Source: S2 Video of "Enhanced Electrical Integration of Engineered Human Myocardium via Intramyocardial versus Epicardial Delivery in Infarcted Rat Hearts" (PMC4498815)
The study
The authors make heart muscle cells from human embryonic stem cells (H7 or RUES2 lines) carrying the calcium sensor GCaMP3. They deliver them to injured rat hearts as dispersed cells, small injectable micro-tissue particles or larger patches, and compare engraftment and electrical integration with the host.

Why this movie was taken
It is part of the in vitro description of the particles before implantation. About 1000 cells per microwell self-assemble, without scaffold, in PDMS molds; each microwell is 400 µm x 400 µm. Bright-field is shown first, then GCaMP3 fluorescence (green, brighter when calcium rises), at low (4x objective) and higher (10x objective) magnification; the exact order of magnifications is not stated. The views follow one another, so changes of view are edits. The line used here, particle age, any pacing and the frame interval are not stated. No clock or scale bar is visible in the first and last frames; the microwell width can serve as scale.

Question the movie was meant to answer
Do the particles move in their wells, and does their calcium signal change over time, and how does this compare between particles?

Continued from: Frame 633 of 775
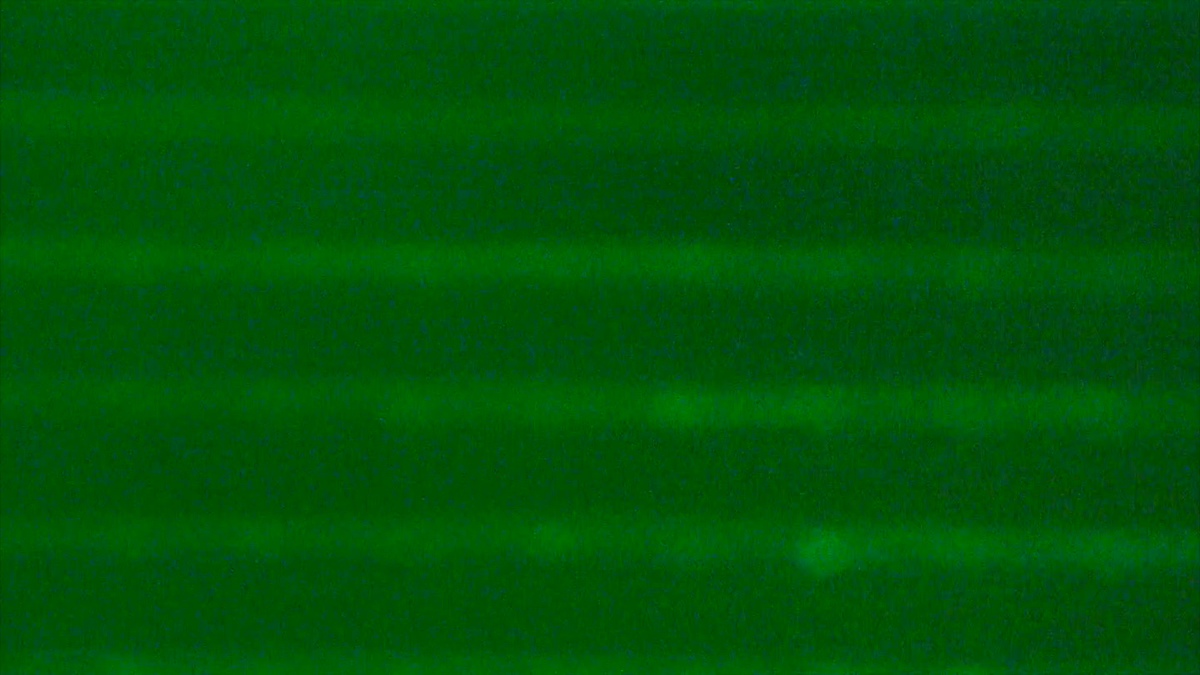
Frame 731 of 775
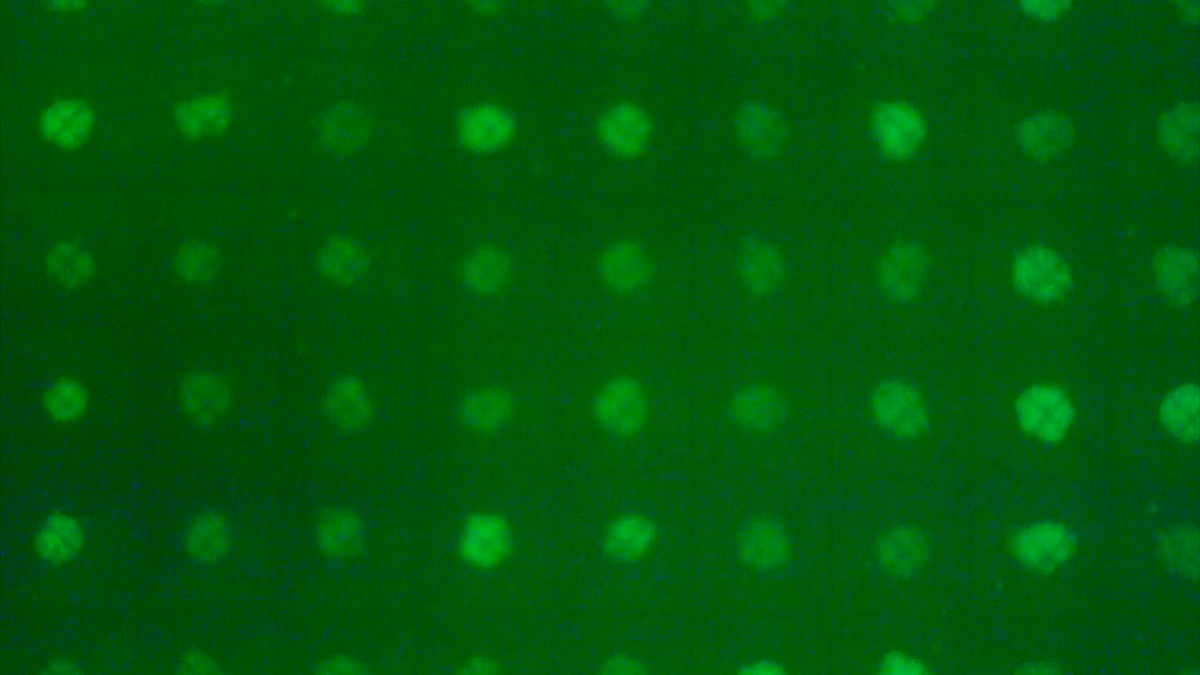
Across the wider array, every micro-tissue runs its own calcium cycle. All 36 particles in the four full rows, including a column cut by the edge, show a transient or the end of one by frame 731. Two are bright near 683, nine at 699 and thirteen at 731, with the rest between transients. No wave sweeps from well to well, which fits independent pacemaking within each walled-off tissue. The crowding at 731 may be chance overlap; a cue shared by some particles remains possible, but shared pacing that captures every tissue does not fit.

Five particles complete a full cycle here, with intervals of about 74–84 frames, close to the shorter intervals between bright-field beats. The first two particles in the top full row rise together near 641 but 8 frames apart the next time, so their rhythms are similar without being locked.

Shapes and spacing place the six close-up tissues near the centre of this array. The earlier upper right particle, sixth in the second full row, peaks near 659 and not near the 713 I predicted, so its rhythm is not fixed either. The earlier upper and lower middle particles, which fired together before the lens change, now peak 8 frames apart near 709–717.

Particles keep their positions. Beats of less than a micrometre would not show in fluorescence at this scale.

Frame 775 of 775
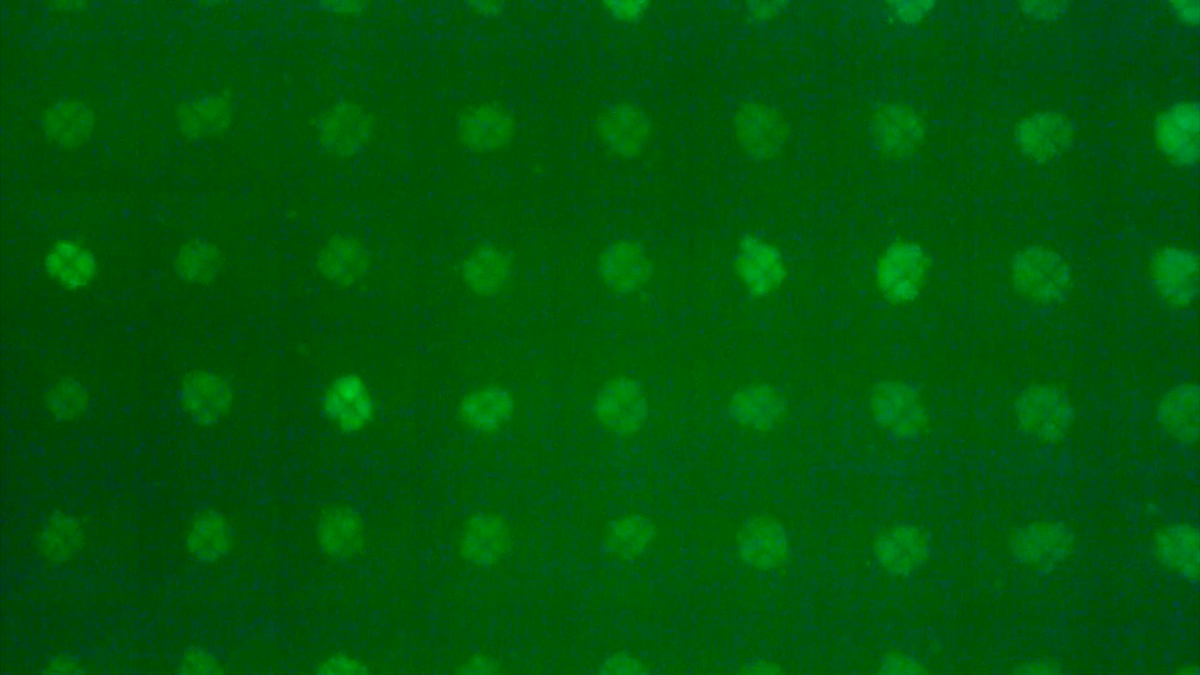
The micro-tissues keep firing one by one to the end, each probably on its own pacemaker. The group active at 731 fades by about 747 without firing again together, which favours chance overlap over a shared cue. Twelve of the 36 particles in the four full rows then begin transients, scattered over 44 frames. In the third full row, the second and fourth particles peak near 757, while the one between them is bright only at 775, so activity is not passing simply from well to well. The sixth and seventh in the row above peak together near 769, but their previous transients peaked 12 frames apart, so they are sliding past each other. Over the whole wide view, adjacent particles fire no closer in time than distant ones, which argues against coupling between wells.

Each particle brightens as a body within about 10–12 frames and loses most of its signal over the next 16–20, as expected for rapid calcium entry followed by pumping. Fifteen particles have now shown two transients: eleven repeat after about 66–84 frames and four after about 110–120, the same two ranges as the bright-field beats. The particle first seen at upper right repeats after 110. Calcium cycling is therefore universal among these particles and asynchronous, and the tissues hold position.

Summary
Human stem-cell-derived cardiomyocytes have gathered into one scaffold-free micro-tissue per microwell, probably held together by cadherins and cortical tension. In bright-field they beat: at low magnification (frames 1–119) nearly every particle stirs and recoils at least once, and at higher magnification (about 209–455) all six contract repeatedly, out of step, by mostly 0.2–0.5 µm and up to 1–2 µm. They keep their place and ragged outlines, with no further compaction.

GCaMP3 then reports calcium. At higher magnification (463–617), all six particles fire transients at different moments: the lower right is already decaying by 477, the upper right peaks near 483, the upper middle near 493, the upper left 525, the lower left 534, the lower middle 565 and the lower right 571. Each brightens as a body and largely recovers within 16–33 frames, consistent with rapid calcium entry, spread through internal coupling, then pumping. At low magnification (635–775) all 36 particles in the four full rows brighten and fade, with no wave between wells. Separate tissues therefore probably follow their own pacemaking cells. Frames 129–205, 457–461 and 621–633 span light, focus or objective changes, and a cut near 596 removes an unknown time.

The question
The particles do not travel or roll in their wells; shifts shared by all of them are field movement. They do contract within the wells, as small, stereotyped movements that recur while the walls stay still. Parts of the tissue shift sideways more than the outline draws in.

Calcium clearly changes over time in every particle that can be followed. Particles differ mainly in timing and somewhat in interval: bright-field beats and wide-view transients mostly repeat after about 65–90 frames or about 110–120, with one early beat after 46. Neighbours fire no closer together than distant particles. The upper and lower middle fire together near 608–617 but not near 493 or 565, so consistent synchrony is not supported. Rates in seconds remain uncertain because no frame interval is given.

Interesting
First, contraction and calcium appear to share one rhythm. Bright-field beats and transients have similar durations and the same ranges of interval, and the upper right particle takes 114 frames in both. The displacement is small, probably because immature, disordered myofibrils spend force as internal strain. I am confident in both signals, less in their one-to-one link, since they were not recorded together. Simultaneous imaging of calcium and displacement, with a myosin inhibitor as control, would test it.

Second, rhythm varies within a particle: the lower right goes from 110 frames to 72, and the upper middle from 76 to 46. Competing pacemaking groups or occasional failed or premature beats could explain this. In other human embryonic stem cell clusters, the shared interval was longer than that of most isolated cells (PMC8178324), so the cell mix may matter. Confidence in the cause is low with so few cycles. Minutes-long recordings at controlled temperature, followed by HCN4 staining of the same particles, would help.

Third, within the particles that fire at 513–571, all sampled regions rise within about one frame of each other, and the upper right particle's thin strand brightens with its body, while the loose cell beside the upper middle does not follow its neighbour in two transients. Attachment may decide electrical coupling. I am moderately sure of the pattern, less of the cause, because glow from the body could spill into the strand. Connexin-43 staining, gap-junction blockers and fast activation mapping would test this.

